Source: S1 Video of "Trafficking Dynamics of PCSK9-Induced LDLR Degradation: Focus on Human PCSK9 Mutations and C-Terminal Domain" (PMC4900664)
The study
PCSK9 is a secreted protein that binds the LDL receptor (LDLR) and regulates its level in liver cells. The authors fuse fluorescent proteins to PCSK9 and LDLR and follow both by live confocal microscopy, comparing normal PCSK9, natural human mutants and truncated forms, made inside the cell or added from outside.

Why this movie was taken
It follows the two proteins when the same cells make both. Human hepatoma HepG2 cells were co-transfected with LDLR-EGFP (green) and PCSK9 D374Y-mCherry (red), a gain-of-function mutant with increased affinity for LDLR. No PCSK9 was added to the medium. Layout: green channel top left, red channel top right, merge bottom left (overlap looks yellow); the bottom right is empty. Confocal images were taken every 5 min in a temperature-, humidity- and CO2-controlled chamber. The printed clock runs from 0.0 to 22.9 h, although the caption says 16 h in total. Scale bar 5 µm.

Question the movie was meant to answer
When and where do PCSK9 D374Y and LDLR appear in cells that make both, and how do their distributions compare over time?

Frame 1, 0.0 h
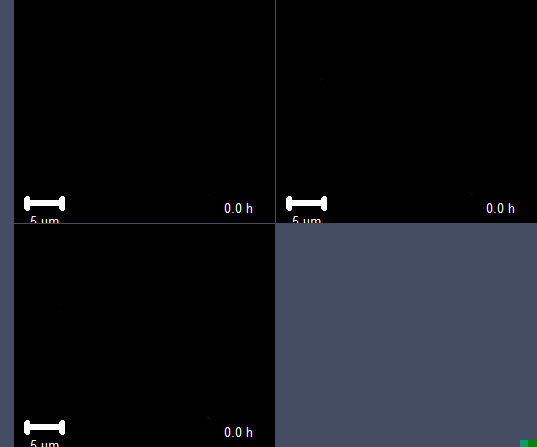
HepG2 cells, like the hepatocytes they model, make both partners filmed here. LDLR is folded in the ER, glycosylated in the Golgi and sent to the plasma membrane, where it captures LDL, enters through clathrin-coated pits, releases its cargo in acidic endosomes and recycles. PCSK9 cleaves itself in the ER, keeps its prodomain bound and is secreted. It then binds the receptor's EGF-A domain and diverts it from recycling to lysosomes. D374Y tightens that binding about 10- to 25-fold at both neutral and acidic pH (PMC3886665), and causes severe hypercholesterolaemia in people. Because these cells make both proteins and receive no added PCSK9, the two could meet inside the secretory pathway or after secretion and re-uptake. The movie asks when and where each appears.

At 0.0 h no LDLR-EGFP or PCSK9 D374Y-mCherry is detectable: no ER, Golgi or cell surface is outlined. Probably the plasmids have yet to be substantially transcribed and translated, or the fluorophores have yet to mature. The one or two barely visible specks in the mCherry channel could be autofluorescent granules or very early PCSK9; this frame cannot separate them. With no transmitted-light view, the dark field does not mean cells are absent, nor does it prove they are here. The background is clipped to black, so weak early expression would also be hidden.

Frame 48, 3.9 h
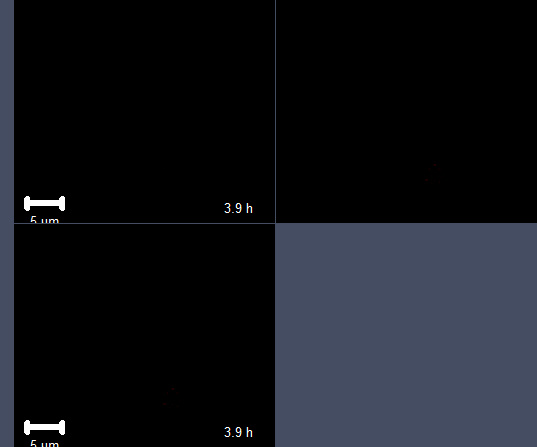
No HepG2 cell in this field and focal plane holds enough tagged protein to detect nearly four hours in. No LDLR-EGFP marks an ER, Golgi or plasma membrane, and PCSK9 D374Y-mCherry shows no steady build-up. The only mCherry-channel signal is a loose group of dim puncta about 2-3 µm across, without an EGFP counterpart. Similar specks earlier appeared in different places and then vanished, so these are not yet an event. They could be PCSK9 in a few vesicles, but drifting autofluorescent granules or debris fit as well.

The length of the lag weakens slow fluorophore maturation as the main cause, since EGFP and mCherry generally mature within about an hour at 37 °C. More likely, plasmid entry into the nucleus, transcription and translation are limiting, early protein remains below the clipped detection threshold, or the expressing cells are not yet in this plane or field, which no transmitted-light view can exclude. Some PCSK9 could also be secreted and diluted in the medium, but that would not explain the missing LDLR, a membrane protein. The cells' own untagged PCSK9 and LDLR remain invisible here.

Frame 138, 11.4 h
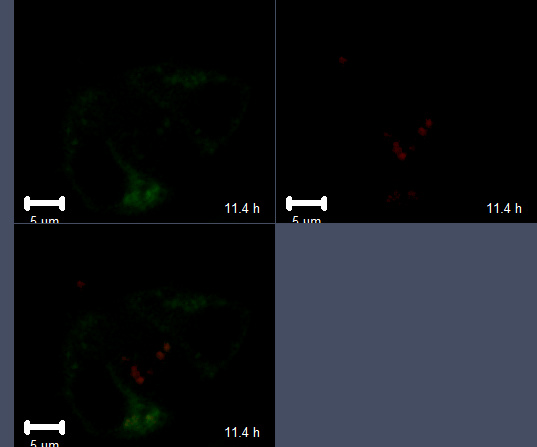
The HepG2 cells have now begun to accumulate tagged LDLR, with PCSK9 D374Y only starting to follow. LDLR-EGFP first shows as a small patch beside one nucleus at about 9.9 h and beside a second at about 10.1 h, then fills a faint, grainy cytoplasm around two dark ovals, probably the nuclei of neighbouring cells or of one binucleate cell. It is densest in a patch about 5 µm wide, as expected if new receptor is passing through ER and Golgi. Weak PCSK9 puncta appear in that patch from about 10.4-10.9 h, after LDLR, so the two proteins may first meet in the secretory pathway, though recaptured PCSK9 in endosomes would also fit. No continuous plasma-membrane line stands out, so surface delivery cannot be judged.

The brightest mCherry-channel puncta have a different history. About 1-1.5 µm across, they entered from the field edge as a group at about 8.2 h, well before LDLR was visible, and travelled some 12 µm in 2.5 h to lie between the nuclei. Each carries a faint, proportionate EGFP-channel signal. Broad-spectrum autofluorescent lysosomes therefore fit at least as well as early PCSK9. Their joint travel suggests a cell or its cytoplasm moving into view, so part of the earlier darkness may have been absence rather than silence.

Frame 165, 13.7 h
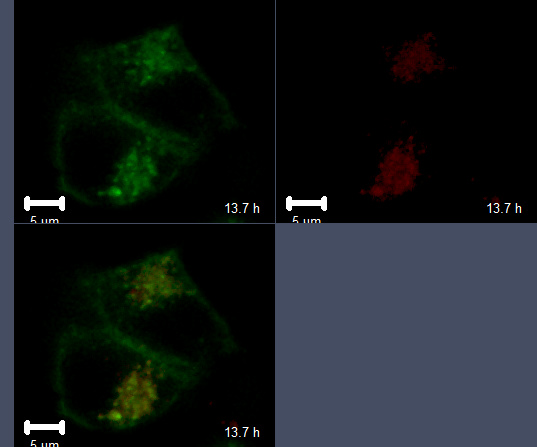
Both proteins are now building up together beside the nuclei, probably as new protein fills the Golgi and nearby endosomes. PCSK9 D374Y-mCherry spreads through the patch already rich in LDLR-EGFP from about 11.8 h, then repeats this beside the second nucleus from about 12.3 h, roughly two hours after LDLR became visible there. LDLR is thus detectable first at each site, although detection sensitivity or slower mCherry maturation could contribute. Equally LDLR-bright places elsewhere carry almost no mCherry, so bleed-through does not make the clusters. The two separate clusters, with an LDLR-marked boundary between the nuclei, favour two neighbouring cells expressing on slightly different schedules.

LDLR also extends through the cytoplasm and along the cell edges, whereas PCSK9 stays almost confined to the clusters. The edge signal suggests surface delivery, but peripheral ER could contribute. The strong overlap fits binding inside the secretory pathway, yet recaptured complexes in endosomes remain possible and co-localization alone does not prove binding. Bright EGFP argues against strongly acidic lysosomes as the main site. The earlier LDLR-poor puncta reach the edge of the lower cluster and are no longer distinct after about 13.2 h, so they were probably not the main PCSK9 pool.

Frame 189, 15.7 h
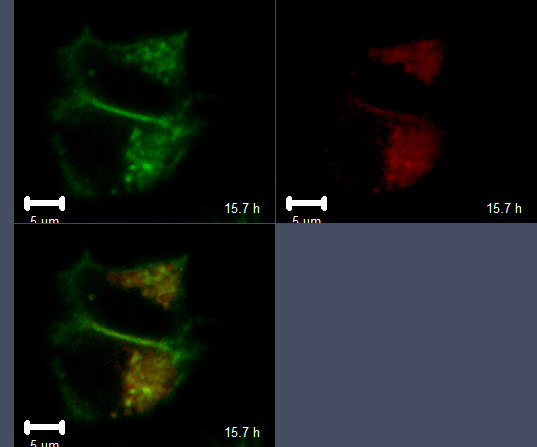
The two HepG2 cells now carry LDLR on their surfaces, and PCSK9 D374Y has probably joined it where they touch. LDLR-EGFP sharpens from a diffuse band into a thin, bright line along the contact by about 14.2 h. A faint PCSK9 line is detectable there in the same image, is clear by 14.7 h and keeps growing through 15.7 h as the LDLR line brightens. This strengthens the case for surface delivery over peripheral ER, although two apposed membranes, now perhaps seen edge-on, would also intensify the line.

PCSK9 could arrive already bound to LDLR, or be secreted into the narrow cleft and captured at neutral pH. Free edges show LDLR but little PCSK9, perhaps because much less receptor lies there or secreted PCSK9 dilutes into the medium. Because the mCherry line rises together with LDLR and follows the same profile, EGFP bleed-through could supply part of it.

The perinuclear clusters meanwhile expand and gain PCSK9. Their shared, rounded puncta suggest endosomes as well as Golgi, with some LDLR-poor PCSK9 areas, but no overall LDLR loss is evident yet.

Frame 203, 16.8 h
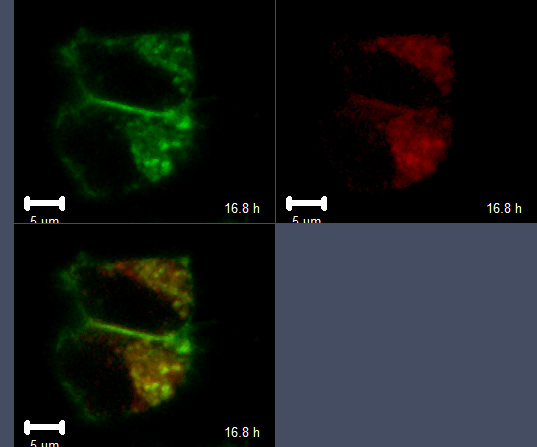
The two cells keep loading both proteins into a reshaping perinuclear compartment, with no sign yet that PCSK9 D374Y is depleting LDLR. In the upper cell the shared cluster spreads around the nucleus toward the contact. In both cells LDLR gathers into coarser, rounded bodies about 1 µm across, whose pattern differs between successive time points. Such mobile bodies probably include endosomes, although dilated Golgi remains possible. Parts of the cluster margins hold PCSK9 with little LDLR: perhaps PCSK9 in ER or Golgi, or lysosomes where LDLR-EGFP has been quenched or degraded.

LDLR persists along the contact with weaker PCSK9, so that pool is maintained rather than passing. From about 16 h LDLR also concentrates in a rounded spot at one end of the contact, probably folded membrane or a large endosome. By 16.8 h this spot holds about 1.6 times the contact's LDLR but only about the same mCherry. LDLR-rich sites thus need not be proportionally PCSK9-rich. The comparison also bounds bleed-through: it cannot explain all the mCherry at the contact, but could account for up to about two thirds of it.

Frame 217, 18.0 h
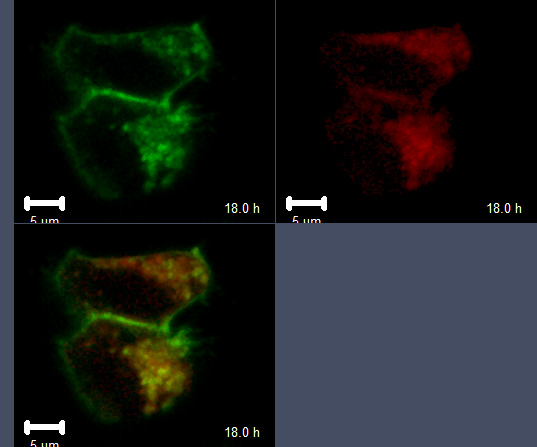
The two cells are partly peeling apart, which shows which membrane each owns. From about 17.3-17.4 h a cleft opens beside the perinuclear clusters, and the contact shortens from roughly 11 to 9 µm. LDLR now outlines the upper cell's freed edge as a single thin line, dimmer than the remaining contact. This supports surface delivery and suggests that two apposed membranes account for part of the contact's brightness. PCSK9 D374Y stays weakly along the contact and is sparse on the freed edge.

The LDLR-rich spot noted at the contact's end stays with the lower cell and bears fine projections, so folded, ruffling membrane now looks likelier than a large endosome. Actin-driven protrusion or retraction fibres could form these.

Inside, the shared bodies keep rearranging. PCSK9 also spreads faintly beyond the clusters and reaches along the upper cell's margin with little LDLR, perhaps as ER-resident protein. The upper cluster's LDLR looks somewhat weaker relative to PCSK9, but cell movement through the focal plane prevents calling this degradation.

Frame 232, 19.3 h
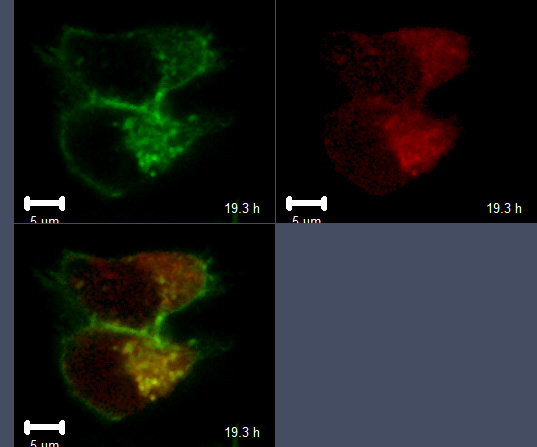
The two cells are remodelling their free surfaces while staying attached, and LDLR travels with the membrane. Fine LDLR-bearing projections now extend from free edges of both cells. The lower cell's LDLR-rich spot fades after about 18.7 h as that margin becomes a pointed protrusion. This supports ruffling membrane over an endosome, probably driven by actin. PCSK9 D374Y fills the protrusion's base but is not detectable in its fine tips.

The contact blurs around 18.7-19.0 h, then narrows again, probably because it tilts. The PCSK9 line falls to less than half its 18 h strength, while the LDLR line loses about a third, so tilt explains part; dissociation, internalization or masking by the rising diffuse mCherry could add to it. That faint signal now overlies even the nuclear regions, most in the lower cell, so out-of-focus ER or cleaved, free mCherry are both possible.

Inside, the cells diverge: the lower cluster keeps bright shared bodies, while the upper cluster loses about a quarter of its LDLR with PCSK9 nearly unchanged. That favours LDLR loss or export over further PCSK9 synthesis, although shape change may contribute. LDLR persists at that cell's surface. From about 18.3 h the upper cell also shows single LDLR-poor PCSK9 puncta outside the cluster, plausibly lysosomes or unbound PCSK9 in carriers.

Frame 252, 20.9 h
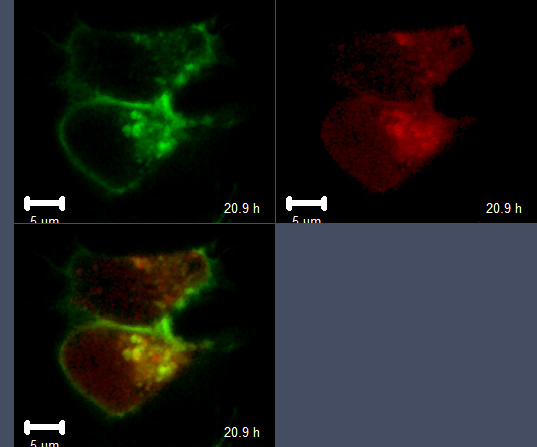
The two cells still hold LDLR at their surfaces despite long co-expression with PCSK9 D374Y, so the mutant has not visibly cleared this receptor pool. LDLR forms a clearer, almost continuous rim around the lower cell, without a matching PCSK9 rim, and persists along the contact. A PCSK9 line partly returns there around 19.5-20.0 h as the LDLR line sharpens, then merges on one side with the lower cell's diffuse mCherry; at this strength bleed-through could produce it. Continued synthesis and delivery may offset receptor removal. On the upper cell's cleft-facing edge, LDLR brightens into a smooth line by 20.7 h, then breaks into PCSK9-poor beads by 20.9 h, probably folded membrane, although forming endosomes are possible.

The lower cell's protrusion narrows into a thin process, and PCSK9 now extends along its proximal part. Its perinuclear LDLR bodies keep rearranging and stay PCSK9-rich. In the upper cell LDLR and PCSK9 now dim together, so their ratio holds steady; focus or shape change could contribute to this step.

Diffuse mCherry keeps rising over the lower nucleus, sparing one small darker patch that may be a nucleolus. This fits freed mCherry, which can enter HepG2 nuclei (PMC13399571), better than ER alone, though out-of-focus ER remains possible.

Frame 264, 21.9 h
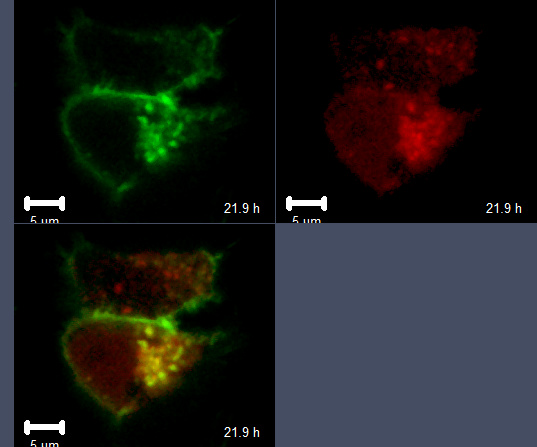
The lower cell keeps re-sorting its shared LDLR-PCSK9 D374Y compartment without visibly emptying it. Rounded LDLR bodies give way to curved, string-like profiles at about 21.3 h, then to separate puncta and, by 21.9 h, a tighter cluster of bright bodies, still PCSK9-rich. This fits endosomes tubulating, fusing and moving, though Golgi elements may contribute. From about 21.1 h a region 1-2 µm wide beside this cluster excludes diffuse mCherry and also lacks LDLR; lipid droplets or a vacuole could do this.

The upper cell loses more of its internal LDLR, about a fifth to a quarter, while PCSK9 falls less and LDLR along its free edge holds steady. Selective LDLR loss or export fits better than bleaching or focus alone, since the lower cell's bodies stay bright. Its discrete, LDLR-poor PCSK9 puncta, up to about 1 µm across, become more prominent and change position between time points. Lysosomes are plausible, since mCherry outlasts EGFP there, but unbound PCSK9 in carriers would look similar.

LDLR persists at both surfaces, including the contact, where any PCSK9 line is weak and hard to separate from the lower cell's diffuse signal. The upper cell's cleft-edge beads rejoin into a continuous line by about 21.1 h and bulge again at 21.6-21.8 h, favouring folded membrane over forming endosomes.

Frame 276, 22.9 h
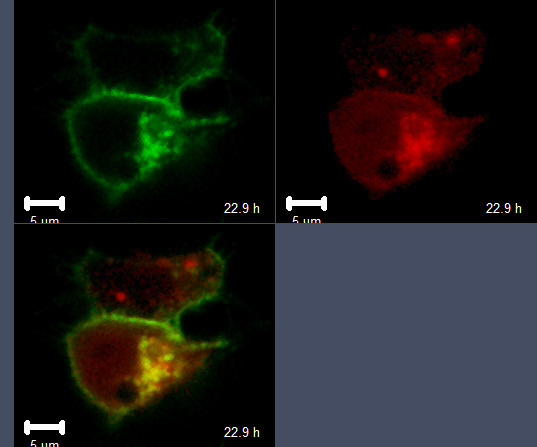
The lower cell ends with its shared LDLR-PCSK9 D374Y compartment still full, while the upper cell has lost most of its internal LDLR and keeps PCSK9 mainly in LDLR-poor bodies. In the lower cell, distinct LDLR puncta crowd into a more continuous mesh by 22.9 h, with a PCSK9-bearing ring about 2 µm across at its edge, perhaps an enlarged endosome or curved Golgi. A few LDLR-poor PCSK9 spots appear there around 22.4-22.6 h, so some sorting or LDLR loss is possible here too.

In the upper cell, cluster LDLR is down to about a third of its 15.4-16 h level, against a much smaller fall in PCSK9 and a nearly steady free edge. A few PCSK9 puncta stand out sharply, consistent with lysosomes.

The lower cell's mCherry-excluding region is now a sharp, round hole about 2.5 µm wide. At 22.4-22.5 h it briefly held an mCherry-bearing spot, with a few LDLR puncta at its border. A vacuole with contents or a group of lipid droplets fits better than one homogeneous droplet or an endosome with a continuous LDLR rim. Diffuse mCherry over the nucleus is at its highest.

LDLR still lines both surfaces, the contact and the thin process; the residual mCherry line at the contact is no stronger than bleed-through could give. Co-expression therefore produces strong intracellular overlap without visible surface clearance, although turnover was not measured.

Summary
HepG2 cells make both LDLR, which captures LDL at the surface and normally recycles, and PCSK9, which binds LDLR and is known from other work to divert it to lysosomes. D374Y strengthens that binding. A group of mCherry-channel puncta entered the field at about 8.2 h, before LDLR was visible; they may be autofluorescent lysosomes. LDLR appeared beside two nuclei at about 9.9-10.1 h. PCSK9 D374Y followed in the lower cell's LDLR cluster from about 10.4-10.9 h and in its neighbour's from about 12.3 h, probably Golgi plus nearby endosomes. LDLR also reached the cell edges, sharpening along the cell contact by 14.2 h with a weaker mCherry line, which peaked around 16 h and fell by more than half by 19 h without vanishing. From 17.3 h the cells partly separated, exposing LDLR-lined free membrane. Their interiors diverged: the lower cell kept bright, rearranging shared bodies, while LDLR in the upper cell's cluster declined from about 17 h to roughly a third, leaving discrete PCSK9 puncta. Diffuse mCherry rose over the lower nucleus from about 17.5 h. LDLR still lined both cells at 22.9 h.

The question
The movie answers this partly. It is clear on distribution: both proteins are visible by 11.4 h and overlap strongly in perinuclear clusters (13.7, 16.8 h). LDLR also occupies the surface, while PCSK9 stays mainly intracellular, apart from a weak line at the contact that is strongest at 15.7-18.0 h. By 20.9-22.9 h the overlap persists in the lower cell but is largely lost in the upper, and surface LDLR remains in both. Order is less certain: LDLR is detectable first at each cluster, but sensitivity and maturation differ, the background is clipped to black, and the cells may have moved into view. Without organelle markers, a PCSK9-free control or turnover measurements, two cells cannot show where binding begins or whether LDLR is degraded.

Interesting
First, PCSK9 appeared with LDLR at the contact but not appreciably at free edges (16.8 h). In the companion movie with D374Y added to the medium, free membrane is outlined strongly, so free edges can bind it; here little may reach them. A narrow cleft may trap secreted PCSK9, or complexes may be delivered there. Confidence is moderate to low, since doubled membrane contributes and bleed-through could supply up to about two thirds of the contact's mCherry. Mixing LDLR-only with PCSK9-only cells, with single-label controls, would test transfer.

Second, the upper cell lost internal LDLR while its PCSK9 fell much less and its surface LDLR held steady (18.0-22.9 h). Bleaching is unlikely because the neighbour stayed bright. Lysosomal delivery, export or falling synthesis could explain this; I am moderately sure of the loss, less of the cause, because shape and focus changed. Z-stacks, LAMP1 labelling, bafilomycin and a D374Y-free control would help.

Third, diffuse mCherry covered the lower cell's nucleus but spared a round body about 2.5 µm wide (22.9 h). Free mCherry can enter HepG2 nuclei (PMC13399571), but in another lysosomal fusion the released tag stayed in lysosomes (PMC3931630), so escape into cytosol is a guess, as is a vacuole or lipid droplets for the hole. Anti-mCherry blotting, nuclear z-sections and a lipid dye would test them.

